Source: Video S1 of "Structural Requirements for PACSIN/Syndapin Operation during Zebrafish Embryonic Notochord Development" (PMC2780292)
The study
The authors combine protein structure work with antisense morpholino (MO) knockdown of pacsin3 in zebrafish embryos, to test what this membrane-binding, endocytosis-linked protein does in early notochord development.

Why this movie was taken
It is the control for films of pacsin3 MO embryos. A wild-type embryo was injected at the one-cell stage with 7.5 ng control MO and 100 pg mRNA for mcRFP, a membrane-targeted red fluorescent protein that outlines cells (shown in grey). It was dechorionated and mounted dorsal side down in E3 medium. Single panel, dorsal midline view: a single confocal section (20x objective) through the differentiating notochord, the midline band, with adjacent mesoderm on either side. One image per minute from 90% epiboly (about 9.5 hours post fertilization) for 60 min, to the one-somite stage (about 10.5 hours); played at 10 frames/s. The file has 50 frames, so the exact span is slightly unsure. No clock or scale bar is visible.

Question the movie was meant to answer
In a control embryo, what do the cells of the forming notochord and the neighbouring tissue do over this hour, in shape, orientation and position?

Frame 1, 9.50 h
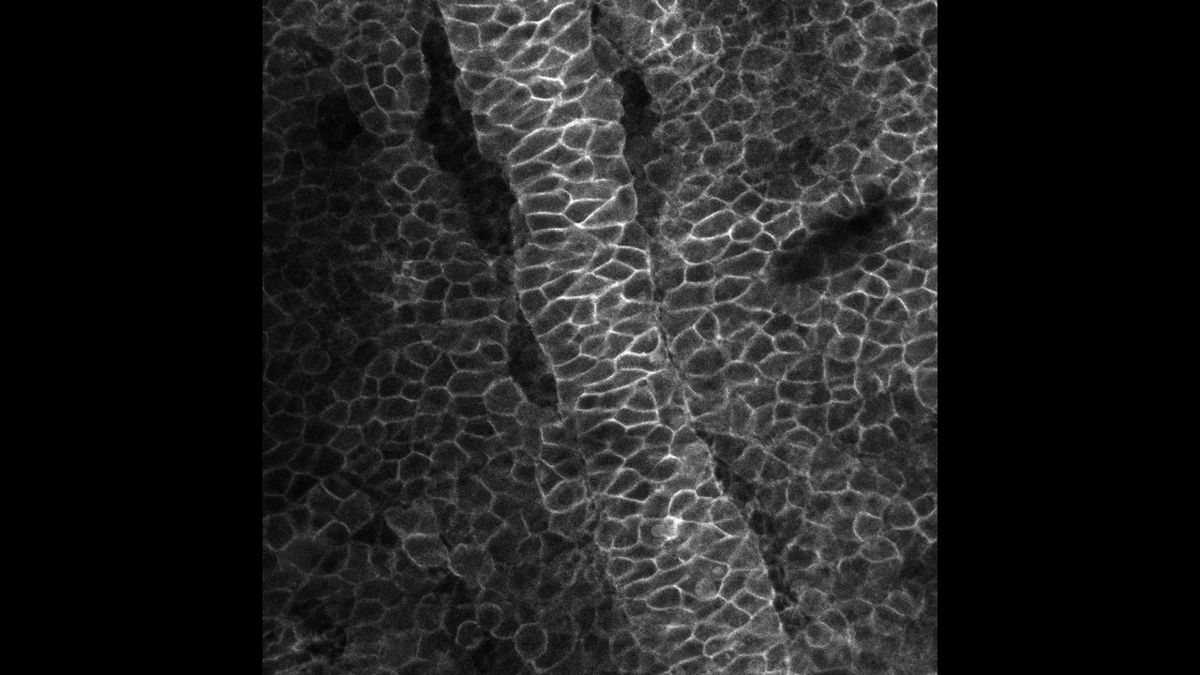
The cells of the future notochord, the chordamesoderm, already form a distinct rod between two fields of paraxial mesoderm, with the membrane-targeted mcRFP outlining each cell. In zebrafish generally, planar cell polarity signalling biases axial cells to lengthen across the midline and wedge between neighbours (mediolateral intercalation), so the rod narrows and lengthens, driving convergence and extension (PMC5882663). Intercalation requires cells to remodel adhesions while staying coherent. Pacsin3, which binds and bends membrane and links it to actin and endocytosis, could plausibly support that, and this control embryo sets the normal course against which the knockdown will be judged.

At about 90% epiboly the process is well under way. Most axial cells are elongated across the rod and packed about three to five abreast, many with tapered ends fitting between neighbours, as expected of intercalating cells, though one frame cannot show movement. Flanking mesoderm cells are rounder and less consistently aligned, although some beside the rod also lie crosswise. The notochord boundary is already smooth along much of its length, where outer cells present blunted faces to cell-poor clefts, probably fluid- or matrix-filled, or press directly against paraxial cells. It is less distinct along part of one flank, so tissue separation may be incomplete there, or the optical section may cross it obliquely.

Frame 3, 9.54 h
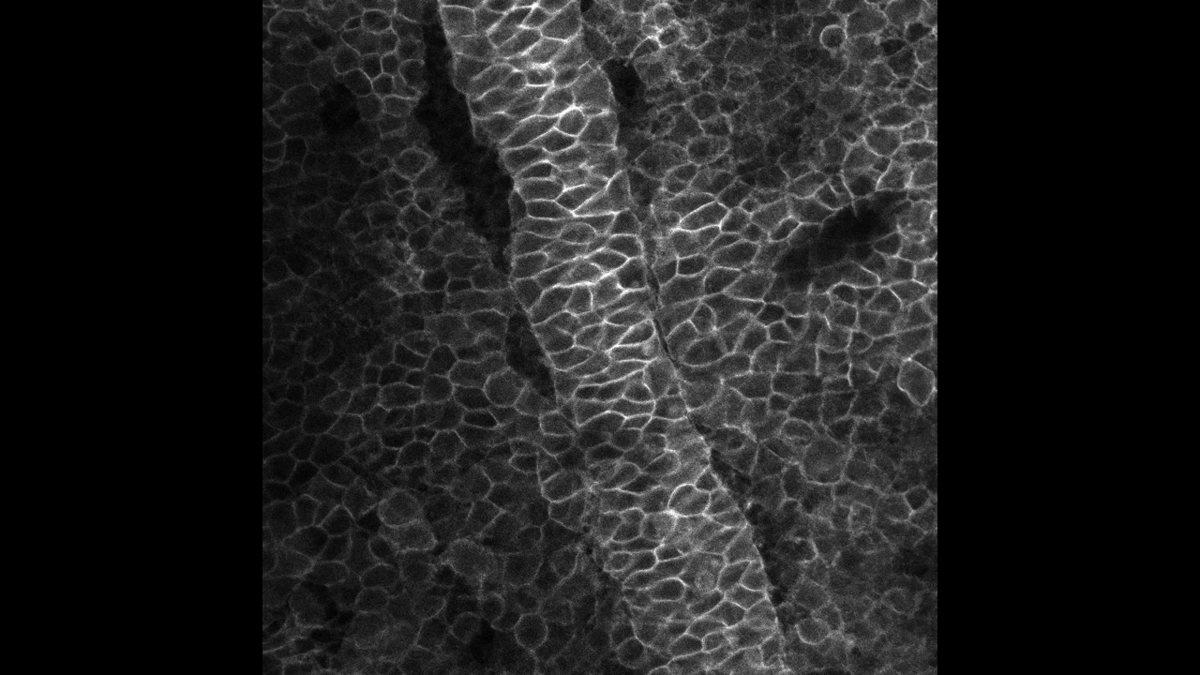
Paraxial mesoderm on both flanks is closing on the notochord rod, as expected of convergence. Over about two minutes, cells on each side move toward the midline relative to the rod itself, by similar amounts, so this is not whole-embryo drift. The wide clefts narrow in places, while a narrow gap between abutting axial and paraxial cells becomes darker and longer along the midpart of one flank. The tissues therefore draw close without visible mixing. In Xenopus, high tension at contacts between unlike cells keeps tissues apart better than differences in adhesion do (PMC5537356), and something similar could act here, although a small focus change could also reveal the gap.

Within the rod, most recognisable cells keep their neighbours and crosswise shape, including a wedge-shaped edge cell whose tip points inward, so no completed intercalation is visible yet. The cells also shift along the axis, faster toward one end than the other, so the visible rod stretches by about 2% on top of any drift. Its width has barely changed. One axial cell becomes rounder, perhaps preparing to divide, though no division is seen.

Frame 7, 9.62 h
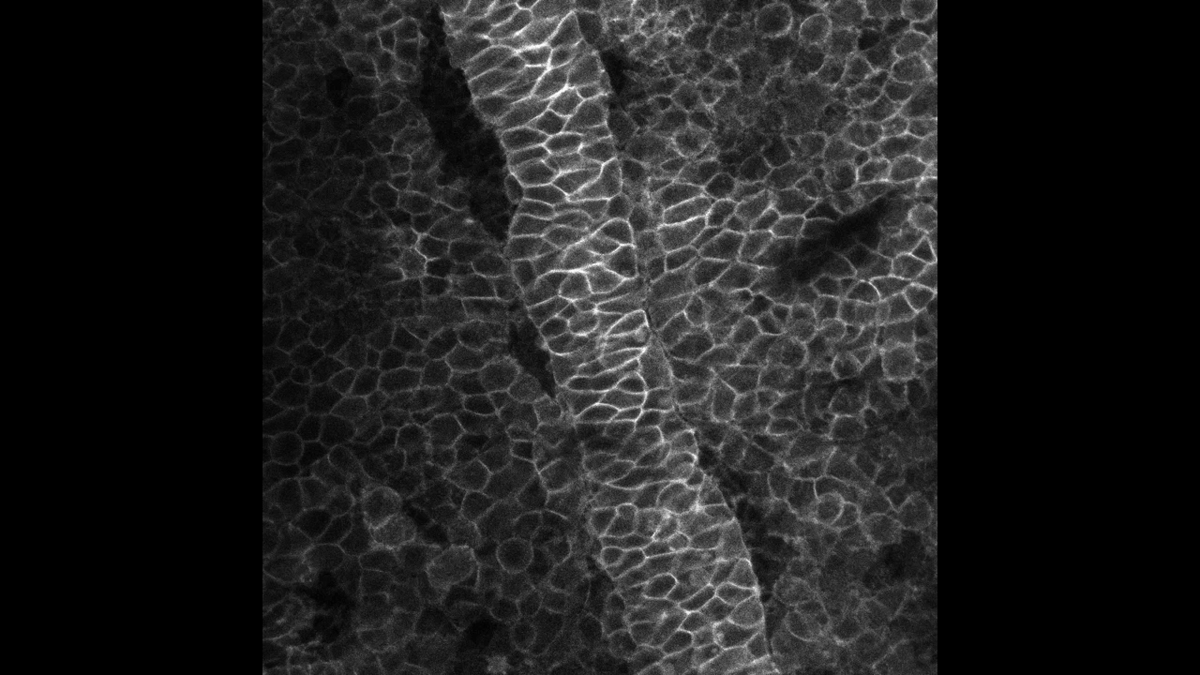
The notochord rod is narrowing and lengthening while paraxial mesoderm presses up against it without mixing in. Over about five minutes the same stretch of rod becomes roughly 5% narrower and 3% longer, along its whole visible length, the combination expected of convergence and extension. Paraxial cells on both flanks move medially with it. Where the narrow gap had opened, most of it closes to a fine seam, and a paraxial profile comes to occupy part of the larger cleft. The axial edge stays smooth, so separation does not depend on open space.

Within the rod, edge cells keep broad, blunt outer faces. One domed cell extends a tapered inner end between its neighbours, while a small cell profile becomes distinct between it and the wedge-shaped cell. This could be early intercalation, with protrusive activity probably suppressed at the boundary, or a cell entering the optical section. The rounded axial cell becomes more angular without visibly dividing, so its earlier rounding need not have been mitotic.

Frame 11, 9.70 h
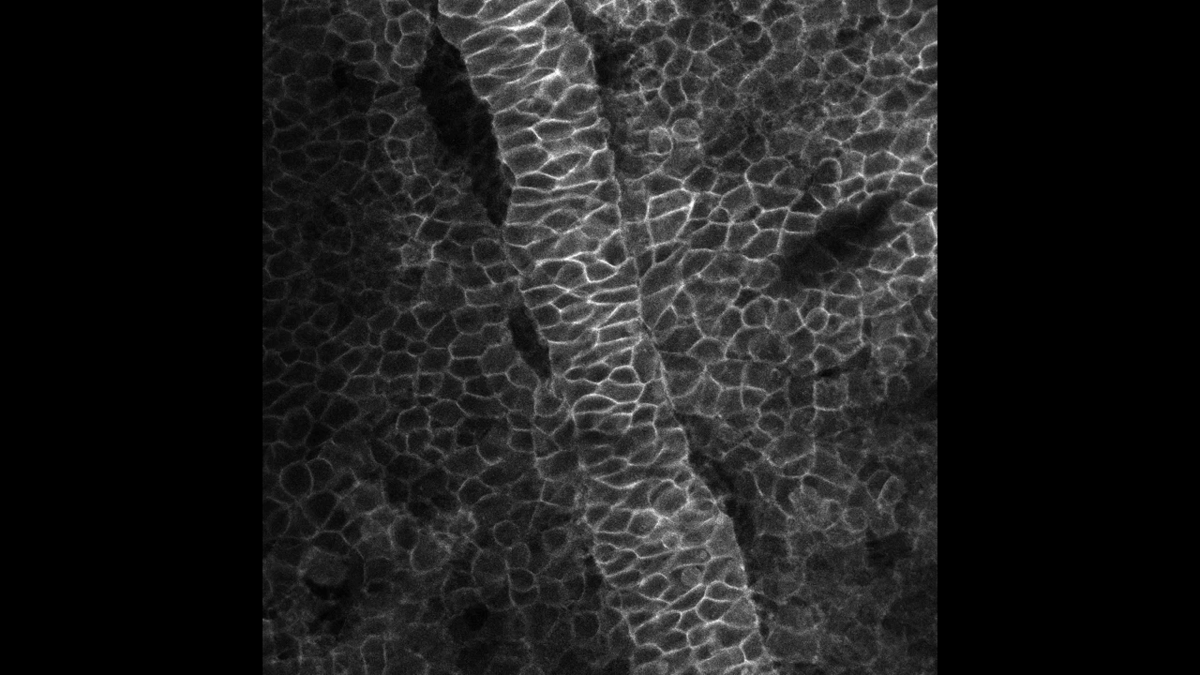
Paraxial mesoderm keeps packing against the notochord rod while still proliferating. On the flank that closed earlier, the large cell next to the seam fits its medial face flush along the axial edge. Its crosswise neighbours become deeper along the body axis as a dim strip between them and the rod narrows, probably a cell lying mostly outside this section. No cell visibly crosses the boundary. Clefts persist elsewhere, so contact remains patchy. Farther out on this flank a short cleft lies across the body axis between paraxial cells; it may be only a chance gap.

A little farther from the rod, a paraxial cell rounds up, loses its clear outline, and within about four minutes is replaced by two smaller rounded cells side by side. This is probably a division, although overlapping cells in a single section could look similar.

Midway along the rod, many axial cells look slimmer along the axis and more stretched across it, some spanning much of its width. Meanwhile the rod loses a further 4% or so of its width and gains about as much in length, so convergence and extension continue steadily. This fits mediolateral intercalation, but I cannot follow a complete neighbour exchange.

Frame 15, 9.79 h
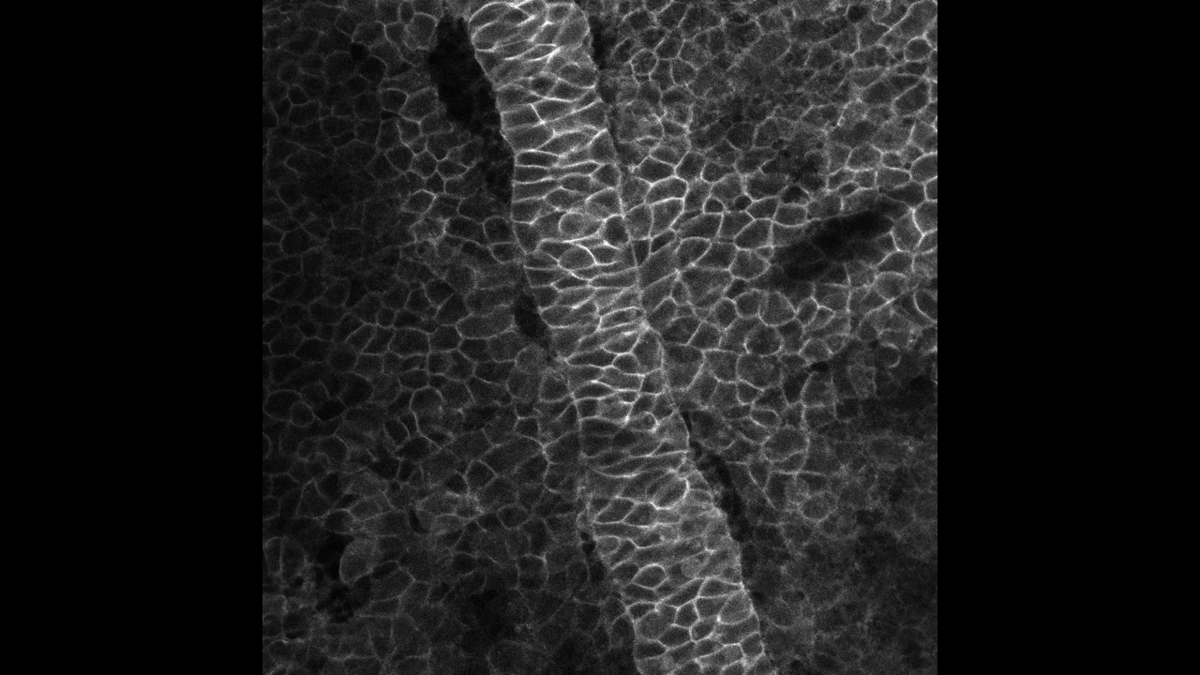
The notochord rod goes on converging and extending, with paraxial mesoderm following on both flanks. Over about five minutes the rod becomes roughly 5% narrower, evenly along its length, and 4% longer; because recognisable cells move apart along the axis as the width falls, a focus change alone is unlikely to explain it. The two clefts on the less closed flank shorten and narrow, and dim cell profiles fill their margins, while the axial edge stays continuous. Convergence probably drives this, though tissue rising into the section would also fill the gaps. On the flank that closed earlier, the dim strip resolves into small outlined paraxial cells fitted against the rod, supporting my reading of a cell mostly outside the section.

Midway along the rod, a small edge cell rounds up and two rounded profiles become clearer among the crosswise cells. These could be cells shouldering between neighbours, preparing to divide, or entering the section; no division or complete neighbour exchange is visible. The paired paraxial cells, probably daughters, lose their crisp round outlines, consistent with post-mitotic respreading or leaving focus.

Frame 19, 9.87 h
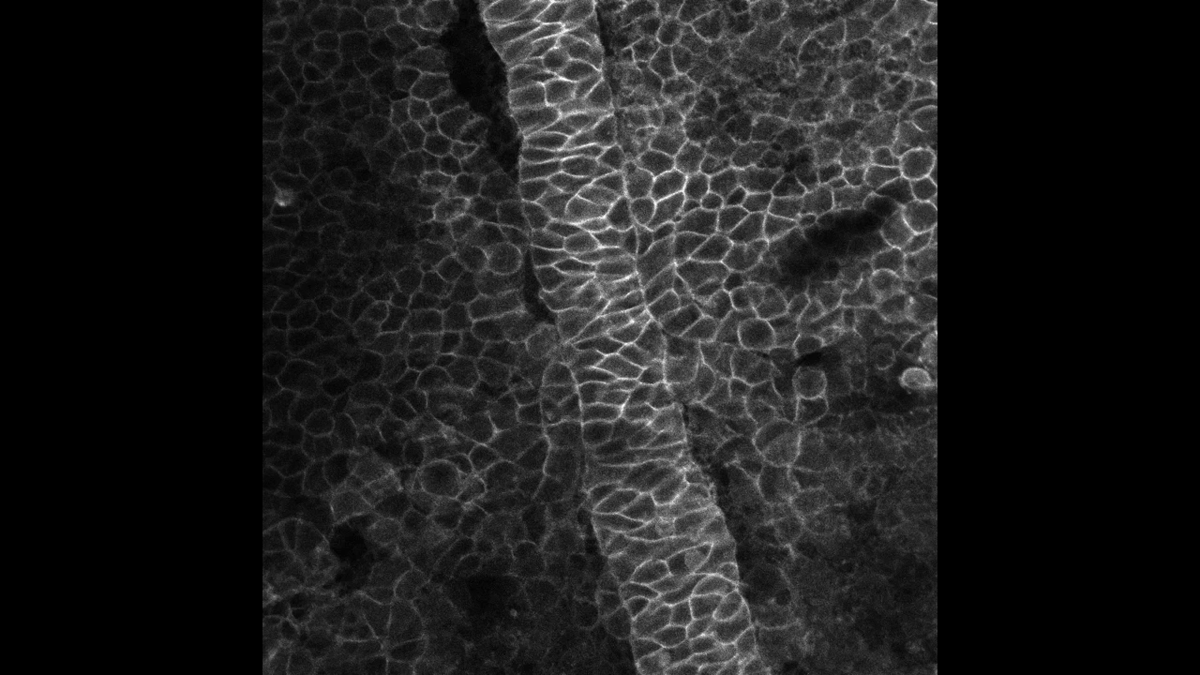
The paraxial mesoderm seems to be entering a burst of cell rounding, which barely touches the notochord rod. Over about five minutes, cells on both flanks take on crisp circular outlines. One beside the narrowing cleft goes from boxy to round in about two minutes. This probably reflects mitotic entry, when cells raise cortical tension and loosen contacts. However, no new division is clear, and a focus change could make some profiles look rounder. On the opposite flank, the lateral cleft lying across the body axis now has a thin slit leading from it toward the rod between rows of paraxial cells, perhaps the first sign of a somite furrow.

The cleft beside the rod narrows but extends farther along it, so closure is not a steady zippering. Pressure from convergence probably reshapes it, and the axial edge stays continuous.

Within the rod, one rounded profile enlarges and stretches crosswise, then shows an oblique membrane across it. That could be a neighbour wedging in, an overlap or a new division plane. The small dark edge cell stays in place and becomes more wedge-shaped, making division less likely. The rod narrows by only about 3% here but is now close to a fifth narrower than at 9.50 h and about a sixth longer.

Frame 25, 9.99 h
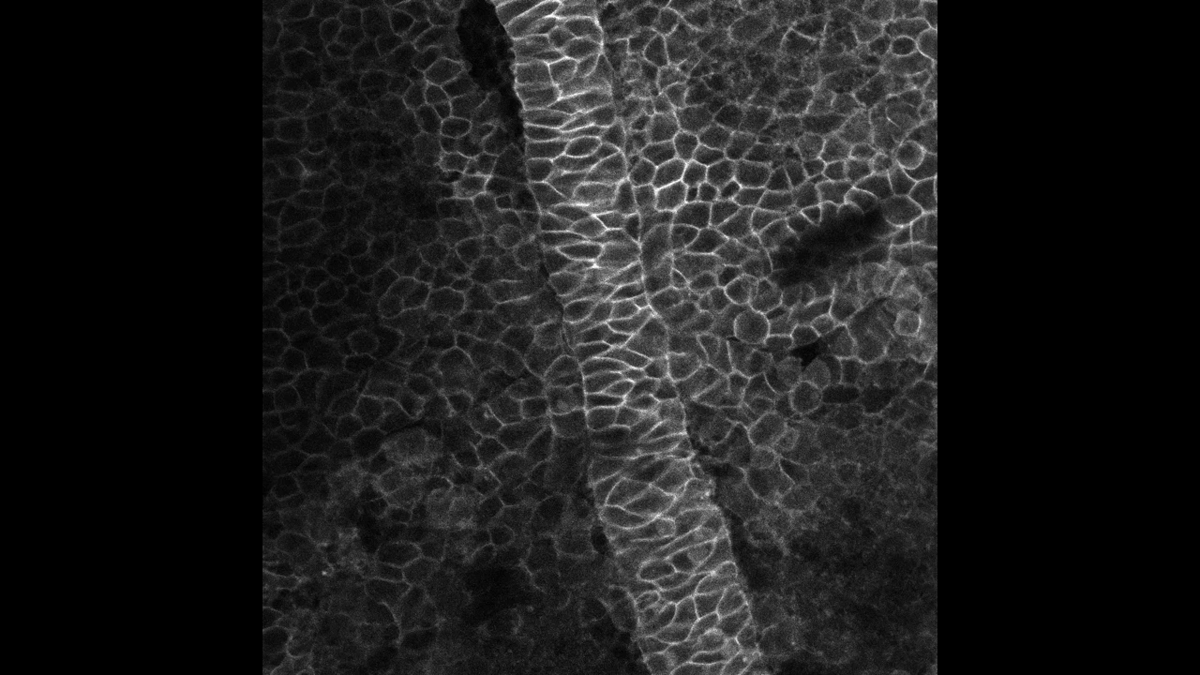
The paraxial mesoderm divides beside a probable somite furrow while the notochord rod keeps converging. On the flank with the transverse slit, a cell next to the cleft rounds up and is replaced by two round cells side by side by about 9.95 h. Another large round cell nearby gains a membrane across it at about 9.91 h and becomes a pair. These are convincing divisions. The slit itself lengthens toward the rod, and a second transverse cleft, roughly opposite, appears on the other flank by 9.95 h. That pairing favours a nascent somite border over a chance gap.

Over about seven minutes the rod becomes roughly 6% narrower and 3% longer, along most of its length. Crosswise cells stay elongated and tightly interleaved, which fits mediolateral intercalation, though I still cannot trace a complete neighbour exchange. Paraxial cells follow from both sides. The middle cleft closes progressively to a fine seam and the larger one narrows, with no visible mixing. The large seam cell slims and lengthens along the rod, perhaps moulded by pressure.

The round cell beside the closing cleft loses its outline and leaves smaller profiles, possibly daughters. In the rod, the oblique membrane persists as its two halves flatten crosswise, so a passing overlap is less likely; division or wedging remains possible.

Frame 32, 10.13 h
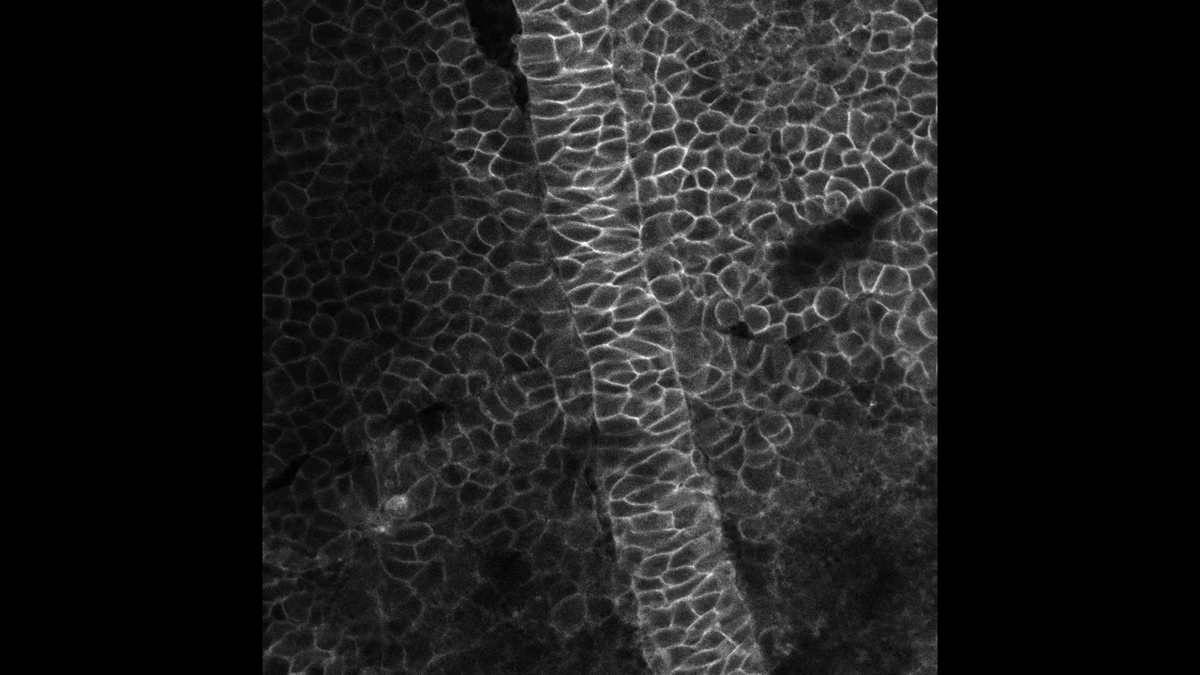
The notochord rod keeps converging and extending, by roughly another 6% in width and 4% in length over about eight minutes, with all parts of the visible rod taking part. Lower axial cells also become slimmer crosswise wedges, and midway the dark edge cell, now triangular, draws its inner end out between neighbours. Both are consistent with continuing intercalation, though no complete neighbour exchange can be followed. The largest cleft shortens further as paraxial cells close in from both sides without mixing.

Paraxial mesoderm continues to proliferate along the probable somite furrow. The cell that had stayed round gives way within about two minutes to two smaller round cells side by side, another clear division. The transverse clefts persist on both flanks. The long seam cell also becomes two profiles stacked along the rod, possibly a second division, or an underlying cell entering the section.

Farther from the rod on the other flank, several cells taper toward a bright spot, where a bright round body appears. They may be extruding a dying cell, but the membrane marker cannot establish that.

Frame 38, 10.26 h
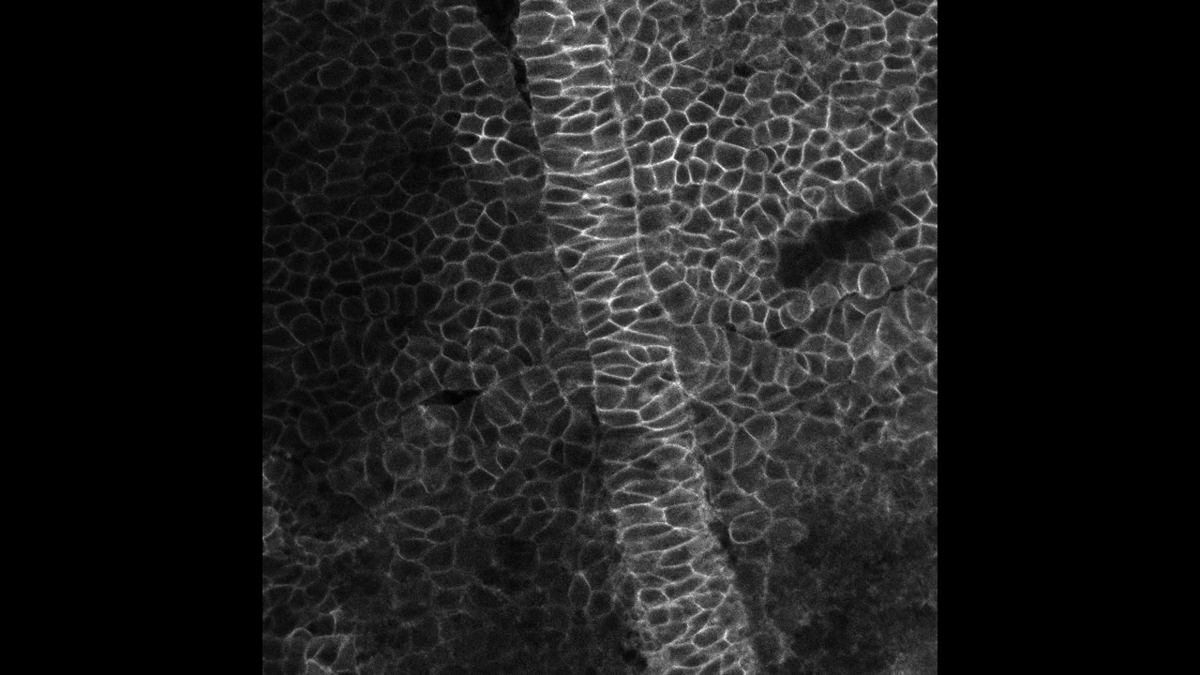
The paraxial mesoderm is probably consolidating its first somite boundary. The transverse clefts, visible on both flanks since about 9.95 h, run outward roughly at right angles to the rod and lie approximately opposite each other across it. Over about eight minutes, one thins from a broad gap into a sharp slit, while isolated pockets opposite join into a longer fissure. Some bordering cells line up in upright rows, as cells at a nascent furrow do. The timing fits, since zebrafish form the first somite at about 10.3 h, and such lasting, paired clefts are less likely to be chance gaps, although no segmentation marker confirms it.

The notochord rod narrows by another 6% or so, slightly more in its lower stretch, and its cells stay packed crosswise. Intercalation probably continues, though I still cannot trace a complete neighbour exchange.

Several paraxial cells remain round, and one beside the furrow divides into two smaller round cells between about 10.15 and 10.19 h. The bright body fades within about four minutes and the tapered cells around it give way to ordinary polygons. This fits a body leaving the layer, but tissue shifting out of the section would look the same.

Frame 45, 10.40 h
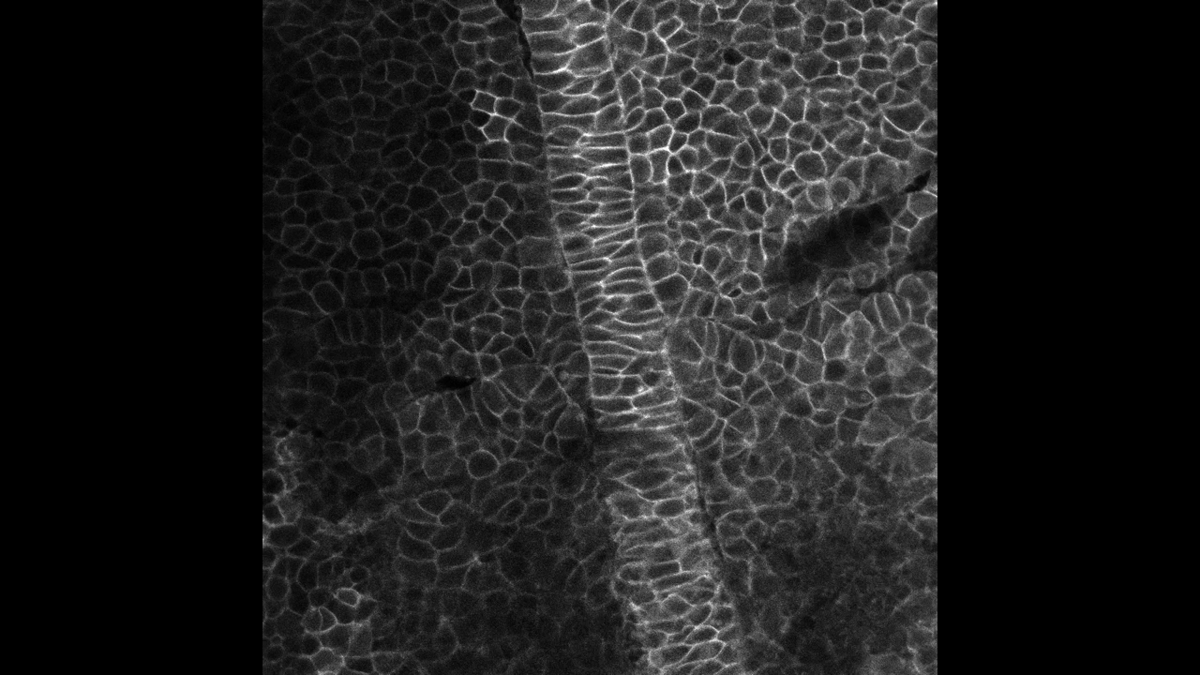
The paraxial mesoderm goes through a cluster of divisions while its probable somite borders tighten. Beside the lateral furrow, one large round cell gives way to two smaller rounded profiles by about 10.38 h. Another, closer to the head or tail along the same flank, does so by 10.40 h, and one or two neighbours may be dividing too. These pairs support my reading of the rounding as mitotic.

The transverse clefts do not keep opening. One thins to a fine seam reaching the rod, and the opposite fissure shortens to a pocket, so open space is a poor measure of progress. Cells bordering the seam stay upright and fan-shaped, which fits early epithelial organisation, though a true somite boundary remains unproven.

The notochord rod barely narrows midway, but its cells become thinner along the axis, and more seem to span nearly its full width. This approaches the stacked-coin arrangement expected from intercalation, although focus contributes and no complete neighbour exchange is traceable.

